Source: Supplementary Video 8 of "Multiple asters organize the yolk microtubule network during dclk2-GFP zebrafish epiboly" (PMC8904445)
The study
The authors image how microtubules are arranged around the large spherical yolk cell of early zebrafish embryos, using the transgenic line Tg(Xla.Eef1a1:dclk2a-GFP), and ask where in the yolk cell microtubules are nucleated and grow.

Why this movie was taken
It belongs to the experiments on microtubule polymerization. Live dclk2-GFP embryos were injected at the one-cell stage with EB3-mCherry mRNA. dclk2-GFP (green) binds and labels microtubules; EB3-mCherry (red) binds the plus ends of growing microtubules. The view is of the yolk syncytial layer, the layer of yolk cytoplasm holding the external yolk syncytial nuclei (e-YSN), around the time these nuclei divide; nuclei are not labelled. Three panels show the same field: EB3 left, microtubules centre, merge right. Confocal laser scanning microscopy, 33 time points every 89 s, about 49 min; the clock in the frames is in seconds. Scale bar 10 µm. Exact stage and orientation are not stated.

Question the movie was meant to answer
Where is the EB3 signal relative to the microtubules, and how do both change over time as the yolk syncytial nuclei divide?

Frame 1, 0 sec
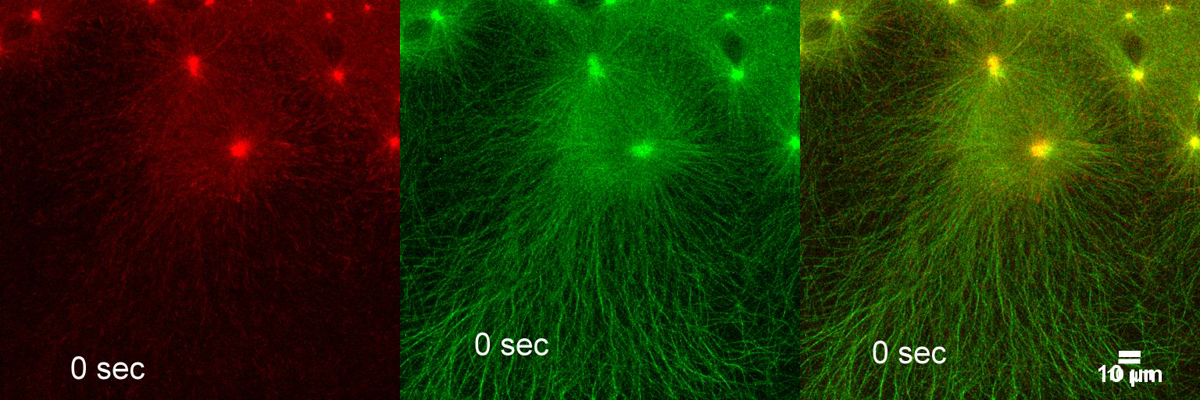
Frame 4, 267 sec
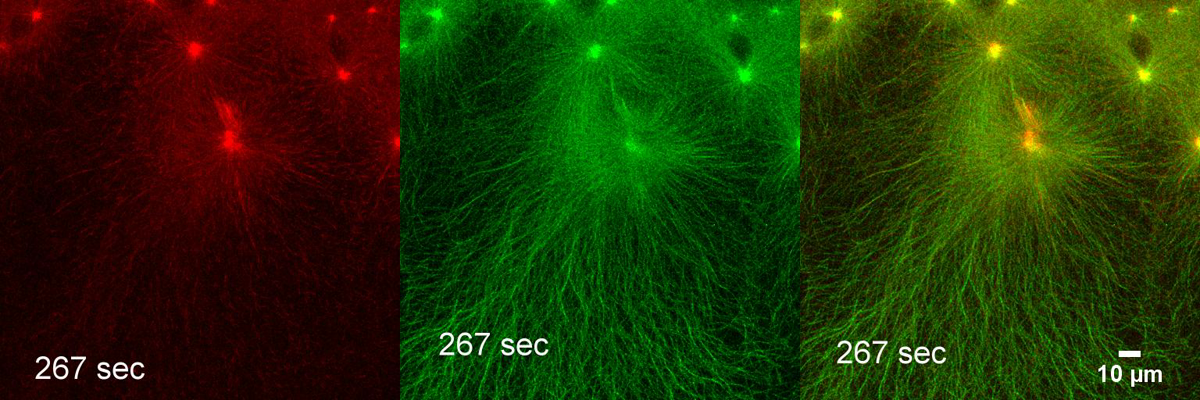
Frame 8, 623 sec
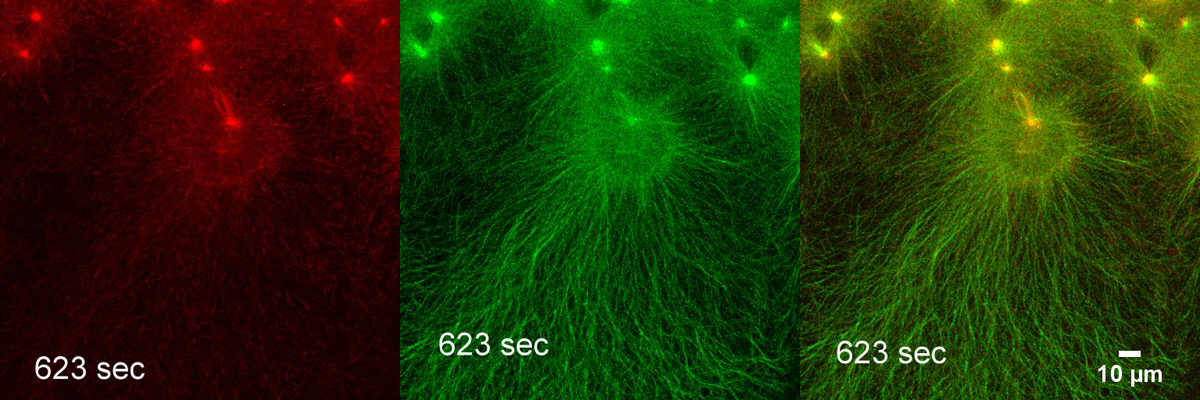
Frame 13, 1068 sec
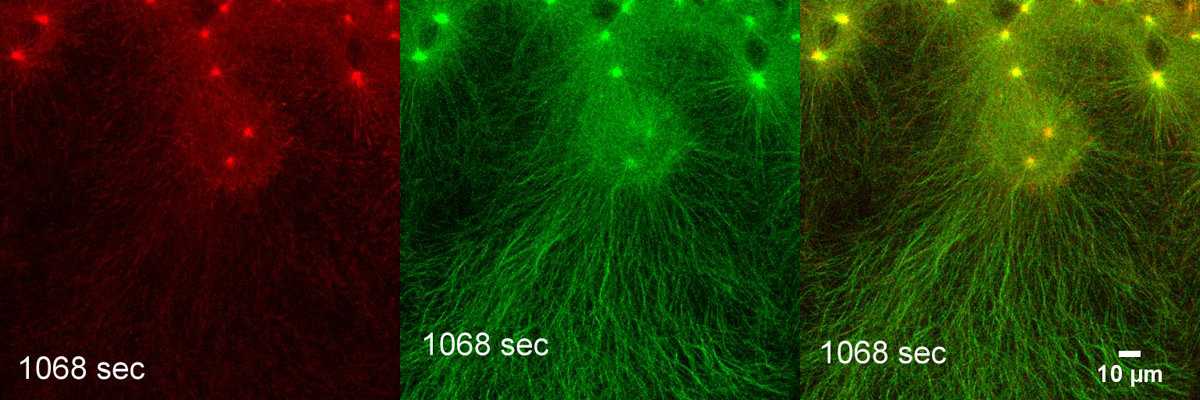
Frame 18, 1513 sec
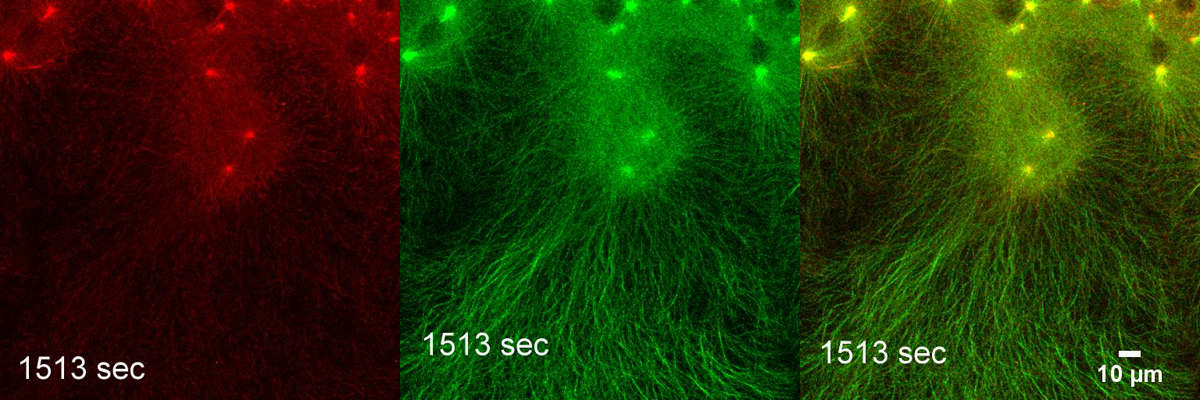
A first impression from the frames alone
An EB3-bearing ring forms where the hollowed aster meets the persistent array. As long fibres disappear from the interior, a thin EB3-enriched rim appears at its edge, on the side away from the upper centre, and the old array begins there. Growing ends may stall or be renewed at a boundary, or persistent fibres may regrow from cut or released ends. A sharp rim also suggests a spatial threshold of disassembly activity around the centre rather than uniform shortening.

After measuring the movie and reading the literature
Brief microtubule-tip arc rims one yolk aster
In one dividing yolk nucleus, a thin arc rich in microtubules and their growing-end marker appeared for about six minutes at the outer edge of the haze around one of its two division centres, just inside the long fibres that run into the yolk.

The tests that would settle this cannot be run here: frames are 89 s apart, so comets have no direction, and there is no inert marker, z-stack or nuclear label. What follows is one event in one embryo.

The movie covers one yolk syncytial division. An EB3-bright bundle, most simply the spindle, stands between the two centres in frames 3-9, and each centre then resolves into two spots. Late mitosis to mitotic exit is inferred.

At one of the two centres a thin bright arc forms. In the lower-right quadrant EB3 is featureless in frame 5, 33% above the inner trough in frame 9, 48% in frame 11 and 17% in frame 13; the microtubule label follows, up to 28%. The arc stays 14-17 µm from a fixed point. From frame 5 to 11 EB3 rises 30% at the rim and falls about 12% inside and 15% outside. Single-frame scores are not exceptional, but all thirds, both channels and three frames together are matched by 5 of 1500 random arcs, and by none that newly arises. The sister centre, splitting at the same time, shows none (0 of 1).

EB3 rises modestly more than the microtubule label: the ratio excess is -0.007 before and +0.114 in frames 9-11, reached by 1.6% of random arcs. It is sensitive to the chosen centre (0.016 in the worst of nine), weak in one third, and still present in frame 16. Most of the rim is therefore both labels together. 'Ring' and 'hollowed' overstate an arc round an interior dimmed by about 12%. The radial fibres do begin just outside.

The best reading (about 45%) is a brief gathering of growing microtubules at the edge of the cytoplasmic island round the pole. Geometry is close behind (about 35%): the same yolk makes dome-shaped aster cores, one of three measured with a bright rim, and an island bulging during division would show a bright wall in both labels. The small ratio gain is the main evidence against pure geometry. Outward release of centrosomal packets, known in worms, fits the timing, but no moving foci are seen. The constant radius gives no support for a sweeping disassembly front; a static threshold is untested.

The paper says only that EB3 marks e-YSN centrosomes and spindles, and separately reports peripheral EB3 in non-centrosomal yolk asters; Fig. 6 and the supplement add nothing on this rim. What is left as new is a transient one-sided rim at a dividing pole, an unreported single case of a known kind.

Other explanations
(1) Edge of a domed or thick cytoplasmic island, brighter along its curved wall, perhaps bulging or shifting in focus during division: about 35%. For: both labels show it; one S6 aster core has a sharp dclk2 rim (100 centre, 159 rim, 66 outside; the other two measured do not); Fig. 3I shows hemispheric cores and Fig. 5I EB3 in thin layers; the S8 disc edge outlasts the rim. Against: shape alone should not raise EB3/dclk2, though that gain is small and centre-sensitive; a fixed shape would not come and go.
(2) Microtubules released from the centrosome with attached nucleating material and carried outward, as in C. elegans: about 12%. For: timing, interior loss with rim gain. Against: no outward-moving foci, rim appears in place; 89 s sampling could miss them.
(3) Static threshold of disassembly activity round the pole: about 5%. Constant radius is compatible; no test; sister pole lacks it.
(4) Noise, compression or bleed-through: about 3%. Joint test 0 of 1500 newly arising arcs; red is blocky, so fine texture is not trusted.

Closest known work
Nearest: PMC8904445 (source, opened): EB3 at the periphery of YCL asters, in thin layers round a poorer core, linked there to faster polymerisation at the edge of large asters. Same: peripheral EB3 and microtubules round a rounded core with radial fibres outside. Left as new: a transient, one-sided rim round a dividing centrosomal pole, one event.
PMC6684319 (opened, passages): C. elegans mitotic exit, outer pericentriolar material breaks into packets with microtubules and EBP-2 comets. Same: growing ends displaced from the centrosome. Differs: discrete foci.
PMC5829501 (opened, passages): PCM disintegrates towards the cortex after anaphase; no EB rim in the passages read.
PMC5207775 (opened, passages): large asters grow as waves with non-centrosomal nucleation; travelling front, whereas this rim is stationary.
PMC7759381 (opened, passages): frog-extract asters with EB1 at the growing periphery; moving front.
PMC12132318 and PMC12912265 (opened, passages): EB3-GFP in zebrafish yolk, comet tracks and speeds; no such rim in the passages read.

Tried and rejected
Other sectors: west shows only a broad dclk2 shoulder present before division; south is contaminated by the moving centrosome from about frame 14. First profile window began at 36 px and missed the peak; redone. First random-arc null did not exclude centrosomes (99th percentile 0.47-0.66) and did not separate the rim; stricter null; joint and ratio nulls in a check (a first version, a check, returned no output). Ratio map by eye suggested no EB3 enrichment; averaged profile shows a modest, centre-sensitive one. Radiality at the rim kept as weak evidence only. Sister centre: no rim, all scores <=0.12. Comet direction not attempted at 89 s.

